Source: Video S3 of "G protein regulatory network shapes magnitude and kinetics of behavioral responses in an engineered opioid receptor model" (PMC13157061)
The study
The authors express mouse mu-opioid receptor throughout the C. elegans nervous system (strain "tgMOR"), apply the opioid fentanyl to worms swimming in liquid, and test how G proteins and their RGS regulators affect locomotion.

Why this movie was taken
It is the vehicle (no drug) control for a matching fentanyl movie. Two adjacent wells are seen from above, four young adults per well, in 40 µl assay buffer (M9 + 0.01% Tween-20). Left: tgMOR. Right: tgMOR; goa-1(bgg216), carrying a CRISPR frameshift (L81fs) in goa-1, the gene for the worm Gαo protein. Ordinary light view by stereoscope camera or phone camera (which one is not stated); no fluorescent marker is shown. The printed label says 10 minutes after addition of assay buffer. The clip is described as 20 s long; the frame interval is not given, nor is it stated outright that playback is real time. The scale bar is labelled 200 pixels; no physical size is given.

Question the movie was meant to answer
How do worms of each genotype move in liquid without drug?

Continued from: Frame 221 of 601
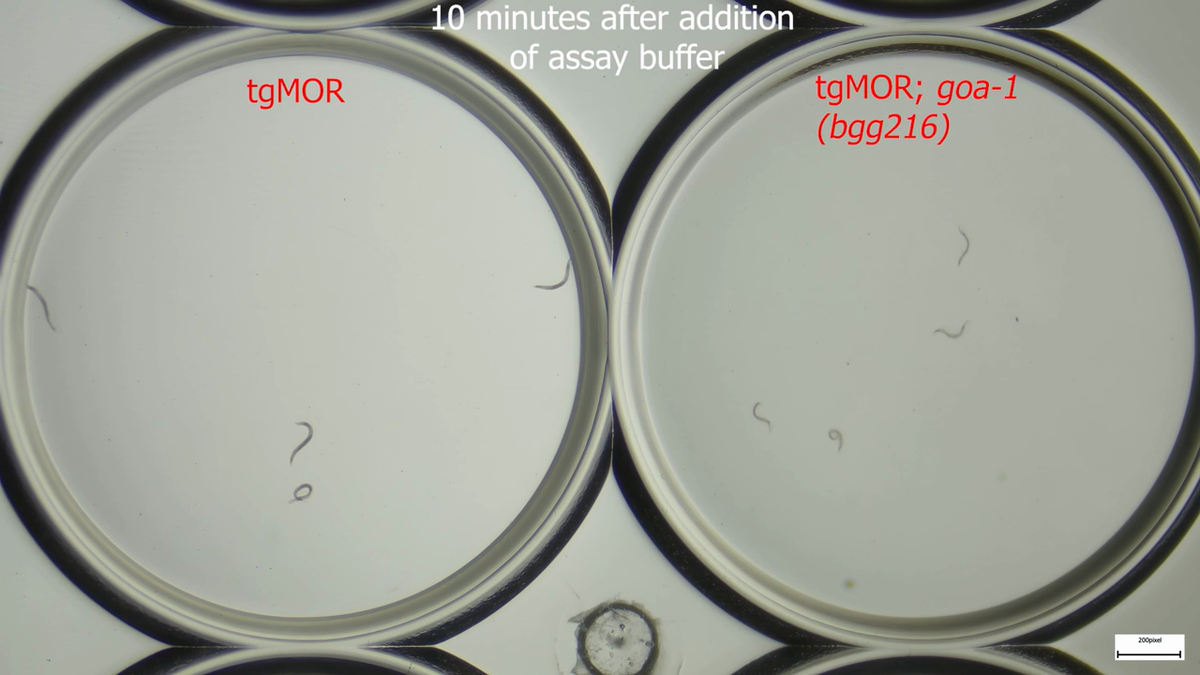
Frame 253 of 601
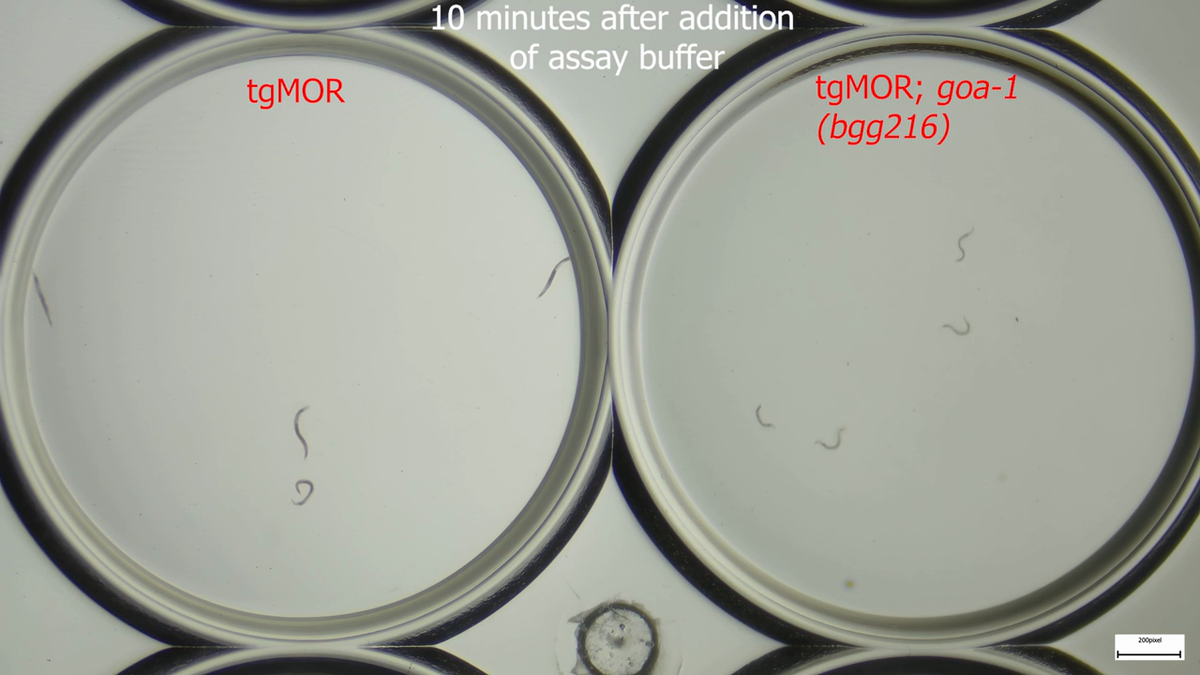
The tgMOR motor circuit can keep very even time: the worm above the ring repeats three successive postures 21-22 frames apart (226 and 248, for example), about 1.4 Hz if playback is real time. Each bend again starts at the end far from the ring, supporting that end as the head. The shared-wall worm completes one similar cycle by frame 242, then straightens and bends only weakly. The outer-wall worm also flattens, so its steady rhythm was short-lived. Both lie against glass, which fits contact damping the beat, though spontaneous slowing is possible. The ringed worm opens into a hook by frame 232, then curls its free end inward, still without an overall switch of sides.

Among goa-1 worms, the lowest holds its coil until about frame 232, then unwinds and forms an open U by frame 253. Its delay is therefore in leaving the contraction, not in moving afterwards. The central worm needs roughly 32 frames per cycle, about 0.9 Hz. The leftmost is slower but regular, taking about 44 frames, near 0.7 Hz, and straightens around frame 242 as it passes between bends. The uppermost stops passing bends from its leading end near frame 240, and by 253 a new one enters from its trailing end.

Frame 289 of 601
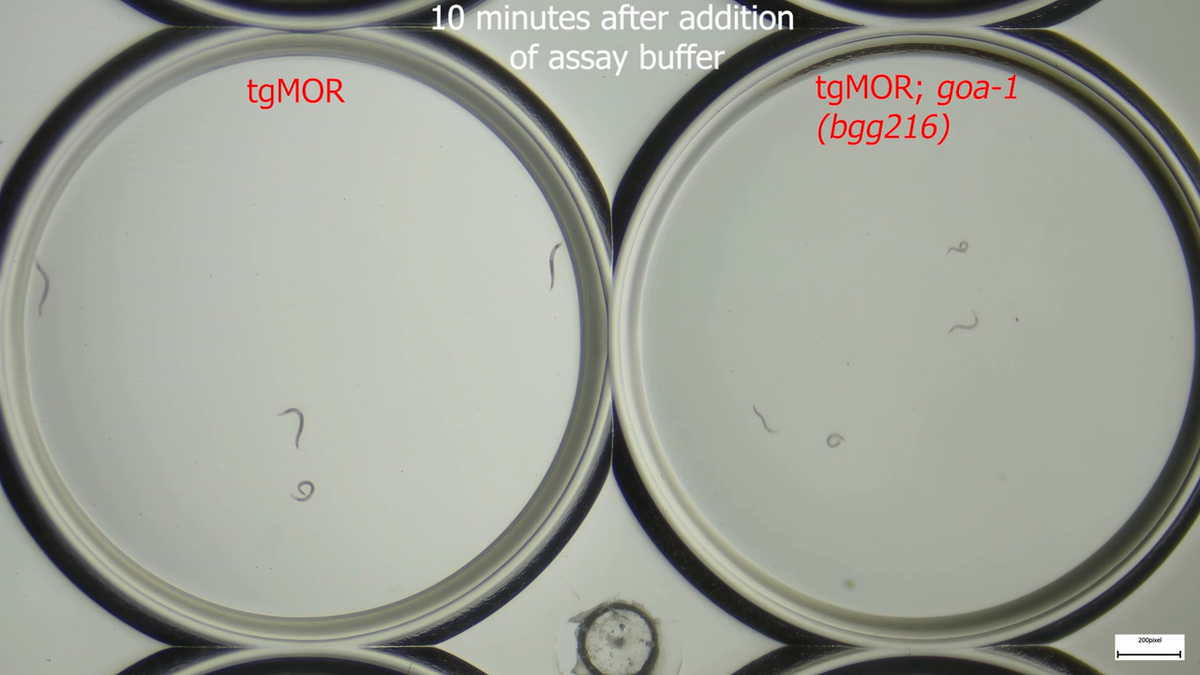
The goa-1 motor circuits still reverse bends, but in two worms the contraction closes the body and is then held. The lowest goa-1 worm, just out of its last coil, straightens by frame 259, folds by frame 265 and stays looped from about frame 271 to the end. This fits excess excitation outlasting its normal phase, or weak opposing inhibition. The uppermost reaches its loop differently: it passes bends from its trailing end and slips backward until about frame 273, then its leading end coils from 275. This is its third backward run followed by a coil, so the loop is probably a turn. The central worm goes from U to arch in about 20 frames and keeps a slow, even alternation, near 0.8 Hz. The leftmost makes only shallow bends.

The tgMOR worm above the ring repeats its postures every 20-24 frames, about 1.35 Hz if playback is real time. The shared-wall worm beats deeply again while beside the glass, which weakens contact alone as the cause of its slowing. The outer-wall worm gradually regains a bend. The ringed worm tightens, then frees an end while keeping its loop, so held coils are still not unique to goa-1 animals.

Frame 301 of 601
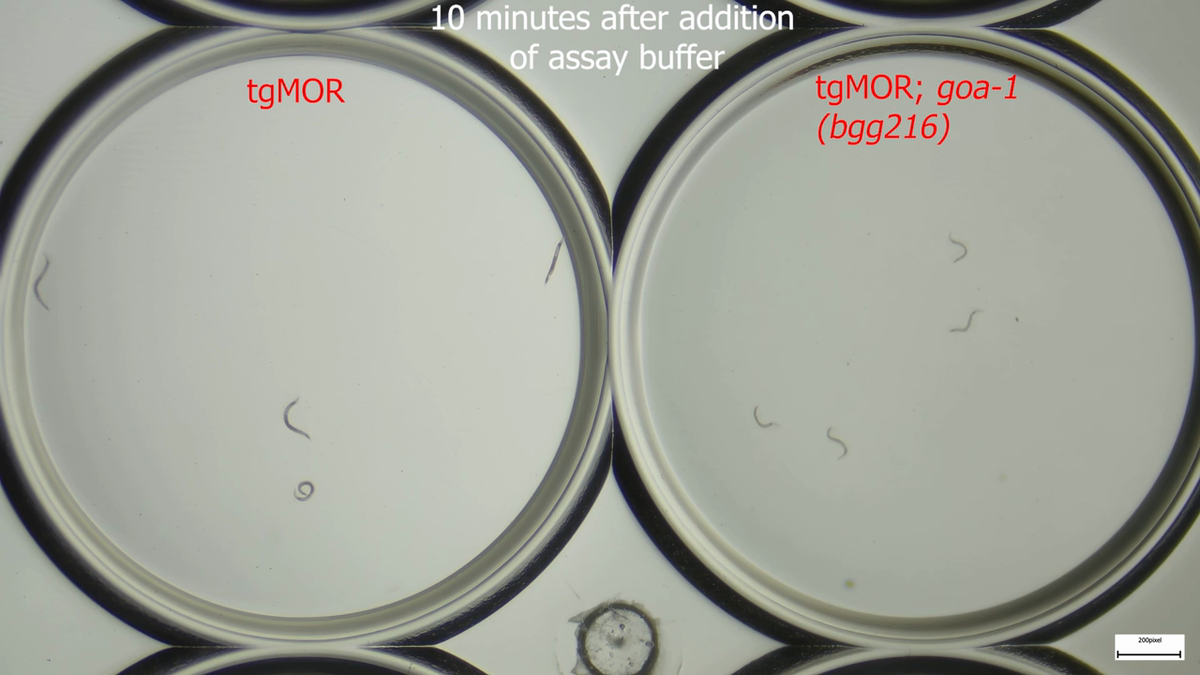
The goa-1 worms release both held loops, and their muscles relax quickly once they do. The lowest worm stays closed until about frame 291, roughly 20 frames in all, then opens to a hook by frame 293-295 and an S by frame 299. The uppermost keeps its loop until about frame 297 and is an open curve by 301. This supports a delay in ending contraction rather than slow muscle, probably because excitation persists or opposing inhibition arrives late. In the uppermost, which coiled after backing, the hold may simply be the length of its turn. The central worm deepens its U until about frame 295, then opens into an S, and the leftmost bends more deeply, so its shallow phase was temporary.

The tgMOR worm above the ring and the outer-wall worm each reverse their bend in 10-14 frames, near 1.1-1.5 Hz if playback is real time. In both, one end switches first while the rest keeps the old curve, again fitting relay along the body; the outer-wall worm has regained its rhythm. The shared-wall worm bends briefly, then straightens. The ringed worm draws its free end inward, still biased to one side.

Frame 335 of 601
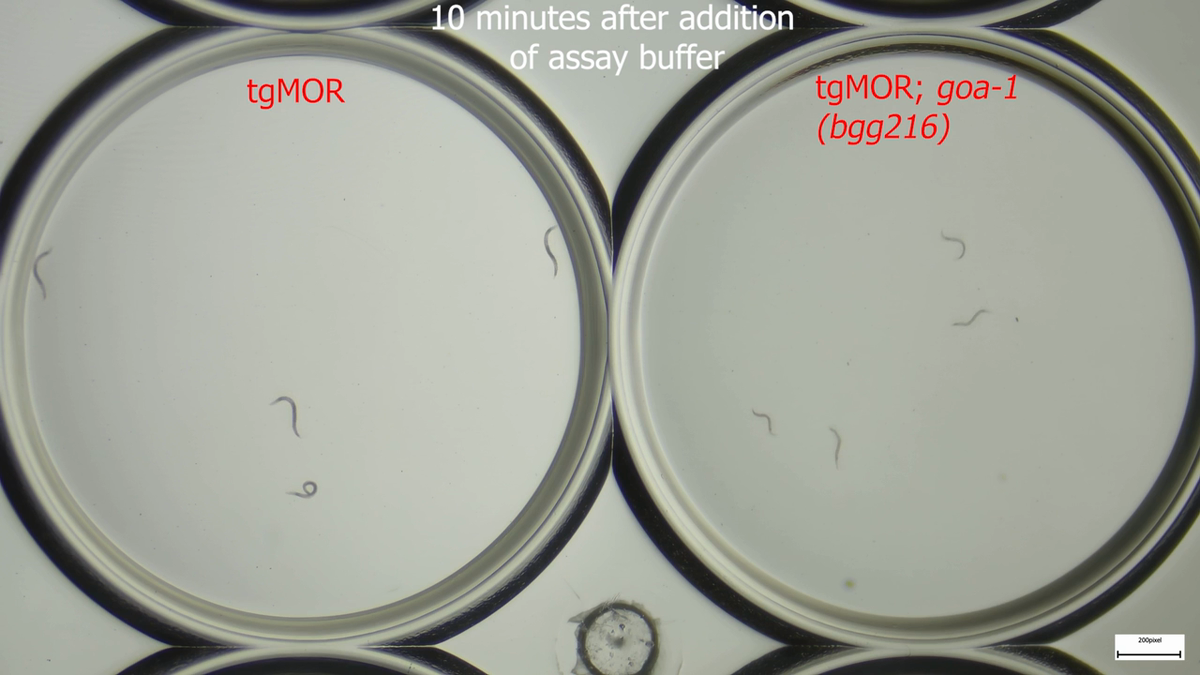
The tgMOR motor circuits settle into steady rhythms that differ between siblings. The worm above the ring passes through the same three postures at frames 301, 307 and 312 and again at 324, 329 and 335, about 1.3 Hz if playback is real time. The shared-wall worm, nearly straight at first, starts beating by frame 309 and repeats its bends every 18 frames or so, near 1.7 Hz, still beside the glass. Contact damping is now a poor explanation for its pauses; its own drive probably switches on and off. The ringed worm stays coiled until about frame 324, then pushes one end out almost straight while the loop persists, so relaxation is again local.

No goa-1 worm closes into a held loop here. The uppermost swims forward, with bends again entering from the end that had coiled, at about 1 Hz. The central one goes from arch to U in roughly 18 frames, and the leftmost from U to arch by about frame 325, keeping its slow cycle. The lowest curls into a U by frame 315, then nearly straightens. Prolonged contraction is therefore episodic, while a slower but fairly regular side-to-side cycle is the more consistent difference.

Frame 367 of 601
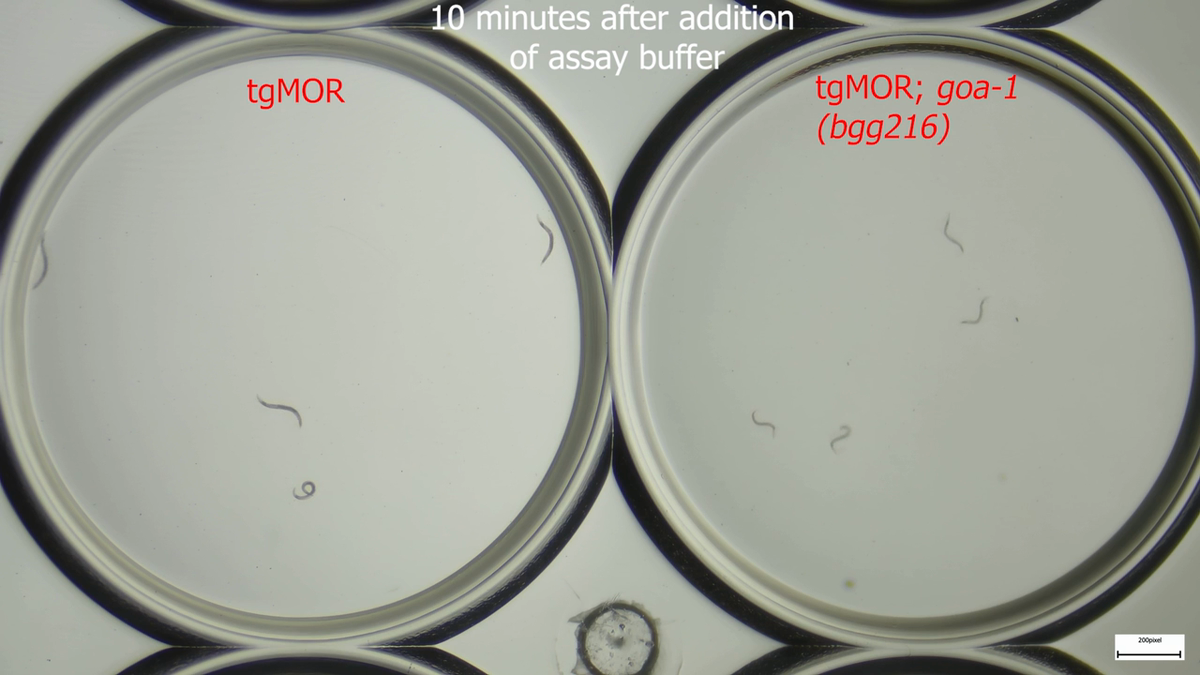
Among tgMOR worms, the shared-wall animal repeats its postures about 20 frames apart (341 and 361, for example), about 1.5 Hz if playback is real time and a little slower than its last bout. The worm above the ring returns to a hooked end after about 21 frames, but deepens that hook until frame 362 before extending on a more sideways axis, probably through one prolonged steering contraction. The ringed worm gradually draws its free end inward, again without switching sides.

The uppermost goa-1 worm now beats steadily every 24-26 frames, near 1.2 Hz, and moves forward, so a mutant circuit can approach the tgMOR rate. Slow side switching is therefore not uniform in the mutant. The leftmost passes from arch to U by about frame 355 and starts back, within a cycle of nearly 50 frames. The central one reaches a U near frame 361, on its usual slow cycle. The lowest changes the direction of its bends: until about 335 they came from the end nearest the edge of the well, and from about 337 a deep bend travels from the opposite end, folding the body at 353-357 before it reopens. Its body shifts toward the newly leading end, so it has reversed its swimming.

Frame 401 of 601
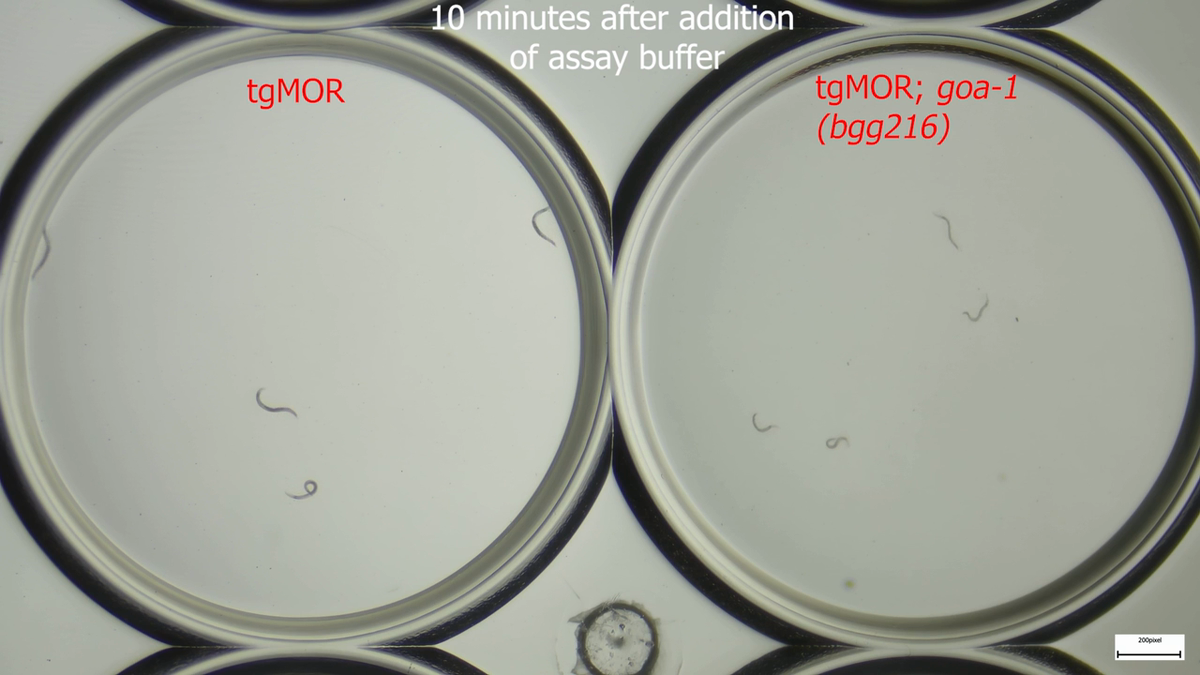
The tgMOR motor circuit slows without losing its head-to-tail sequence. In the worm above the ring, a bend forms at the probable head end by frame 384, occupies mid-body by 390 and reaches the far end by 395, while the leading end straightens and then hooks the other way. Its postures at frames 367 and 373 recur at 395 and 401, a 28-frame cycle, near 1.1 Hz if playback is real time and down from about 1.4 Hz. The shared-wall worm bends weakly until about frame 390, then folds deeply by 401. The ringed worm extends its free end slightly but keeps its loop.

The central goa-1 worm reverses. It goes from U to arch by frame 379 and straightens by about 385, with bends still entering from its leading end. From frame 389 a sharp new bend forms at the trailing end instead and starts to travel forward along the body, so its circuit has probably switched to the backward pattern. The lowest coils by frame 378, then reshapes into a tight S with a small closed loop at one end by 401. Its strong contraction is thus redistributed along the body rather than frozen, probably because excitation stays high while bends still propagate.

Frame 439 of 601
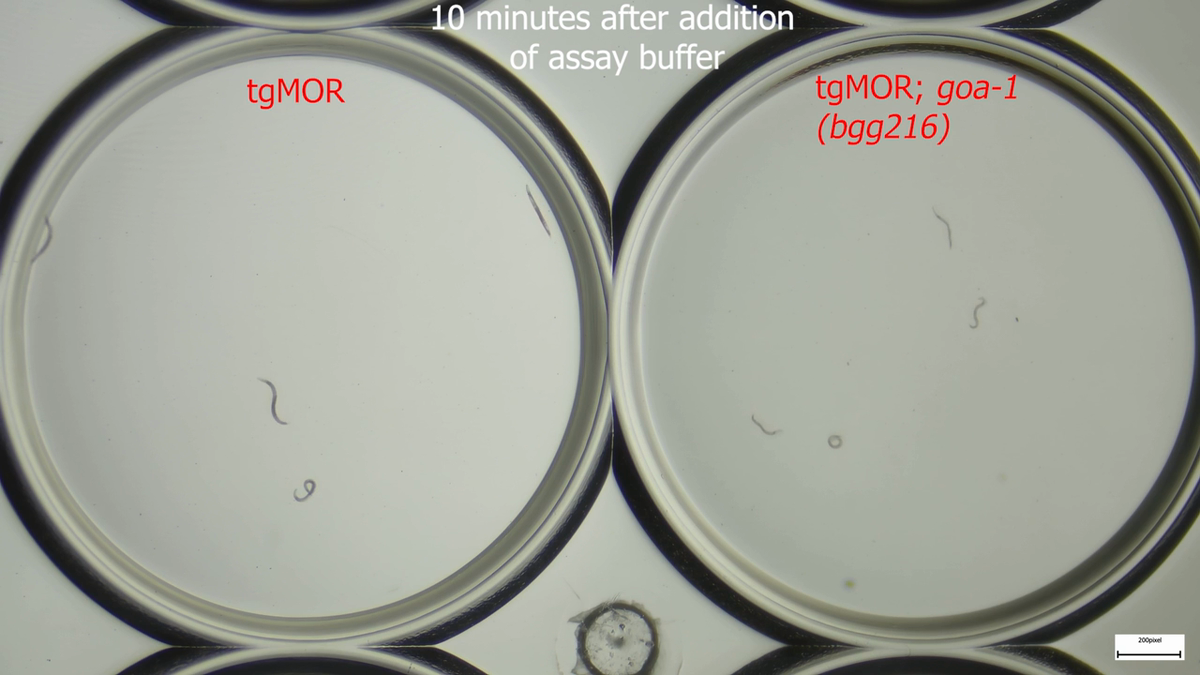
One tgMOR motor circuit suspends its rhythm for a third probable steering turn. In the worm above the ring, the leading end curls until the body nearly closes by frame 414, and the deep bend is held through 426. By 433 that end extends on a much steeper axis, and by 439 it bends the opposite way. Strong one-sided drive probably delays reversal, then ordinary alternation resumes.

The shared-wall worm reverses its bend twice by about frame 420, then damps to almost straight, another break in its drive. The outer-wall worm returns to the same arch at frames 401, 420 and 439, about 1.6 Hz if playback is real time. The ringed worm draws its free end slowly inward.

The central goa-1 worm keeps passing tight bends from its former trailing end, each moving toward the other end, and its forward drift stops and turns slightly backward. This is sustained backward swimming. The lowest opens to a hook at 414, closes by 420 and stays ringed to the end, so its contraction is not always redistributed, as I inferred last time. Prolonged excitation would fit, but the tgMOR turn shows that held deep bends alone do not mark Gαo loss. The uppermost beats steadily but shallowly and the leftmost continues its slow cycle.

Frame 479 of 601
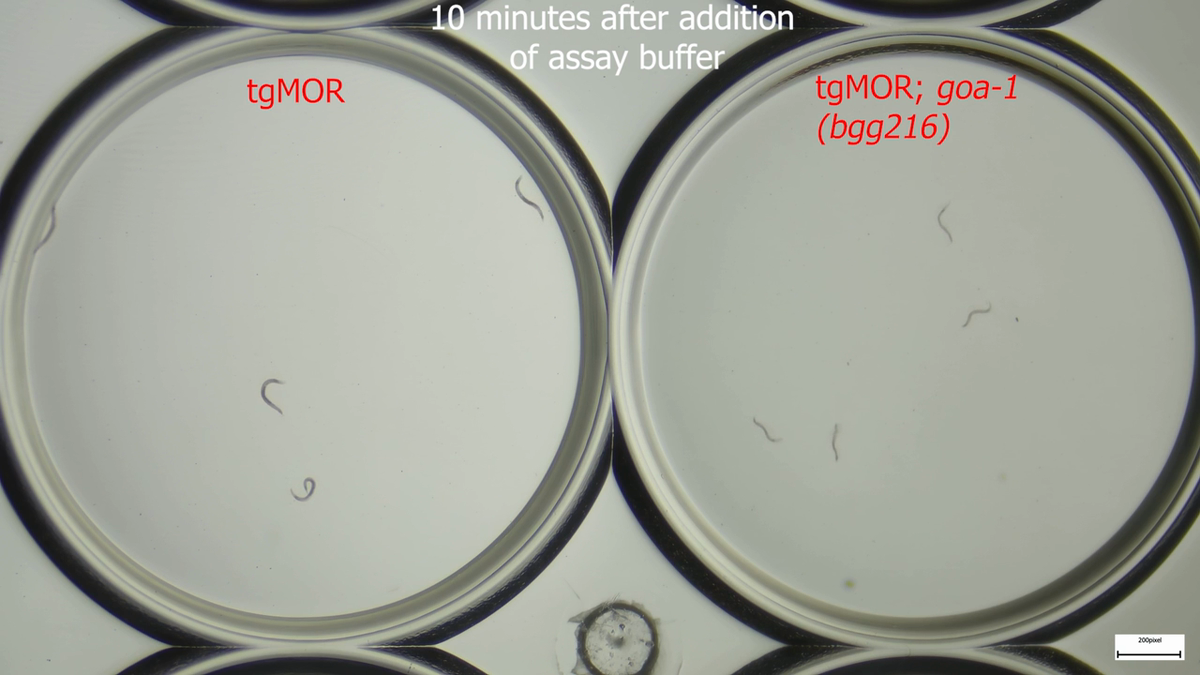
The tgMOR motor circuits run steadily but at separate tempos. After its probable turn, the worm above the ring alternates regularly, repeating its C at frames 452 and 479, about 1.1 Hz if playback is real time. The shared-wall worm, nearly straight at first, restarts at once and repeats three successive postures 20 frames apart, near 1.5 Hz. Each animal probably sets its own pace, through internal excitability or mechanical feedback. The ringed worm moves its free end slightly out and back while keeping its loop.

The central goa-1 worm ends its backward run in a deep turn. Its last backward bend remains as the former leading end curls round, making a closed figure-eight by about frame 459. It opens through 466, and bends then enter from the original leading end again, so forward swimming resumes. Both sides contract at different points along the body in this posture, so strong excitation with side alternation preserved fits it better than a one-sided bias. The lowest stays closed until about frame 452, some 30 frames in all, then opens by 459 and is almost straight by 479, so its muscle again relaxes once drive ends. The uppermost still bends only shallowly, at about 1.1 Hz.

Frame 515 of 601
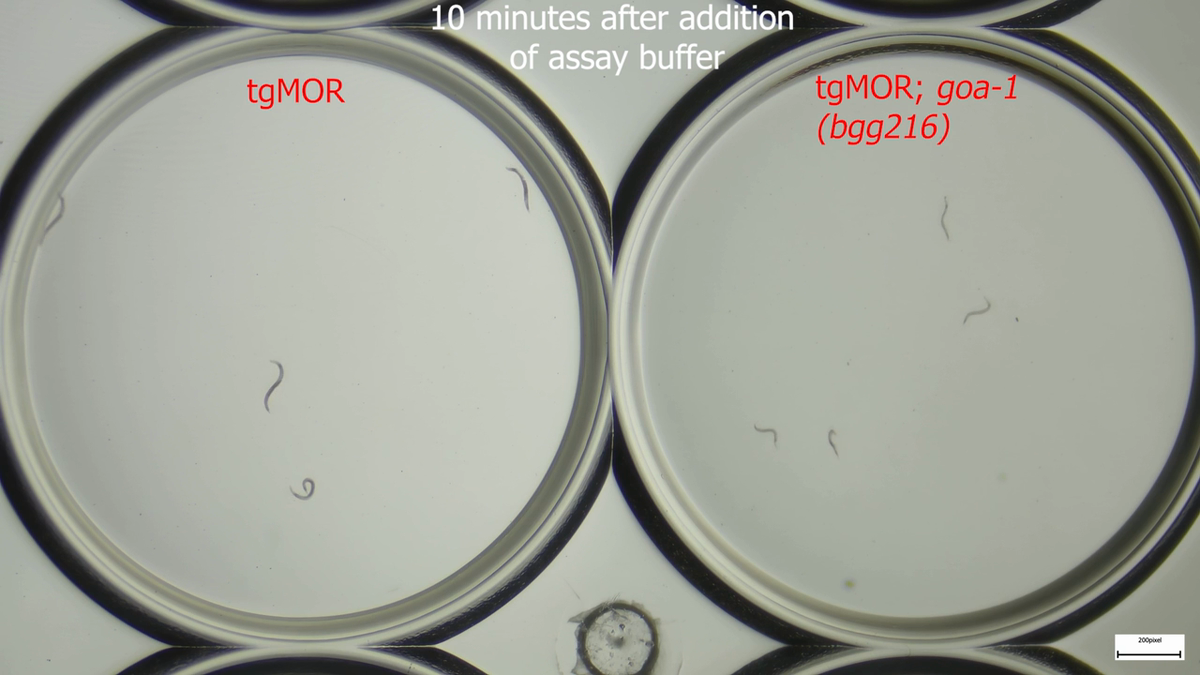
Three tgMOR motor circuits keep alternating at their own tempos, while the fourth keeps its one-sided bias. The worm above the ring returns to a deep C at about frames 503-507, roughly 26 frames after the last, near 1.1 Hz if playback is real time. The shared-wall worm repeats two successive postures 18 frames apart, about 1.7 Hz, then weakens to a shallow curve and is almost straight by 513, another brief loss of drive. This supports individual pacing. The ringed worm extends its free end by 503-509 and draws it back by 515, so local relaxation and contraction continue around a persistent loop.

The lowest goa-1 worm is almost straight at frame 485, looks about half as long from 491 to 503, then lengthens and hooks one end by 515. It becomes no thicker while it shortens, so it has tilted steeply in the fluid rather than folded, and this is no sign of another prolonged contraction. The leftmost goes from a U to an arch-like hook in its slow cycle. The central one unfolds and alternates again, passing through a straight diagonal to an arch by about 505, and the uppermost bends only shallowly.

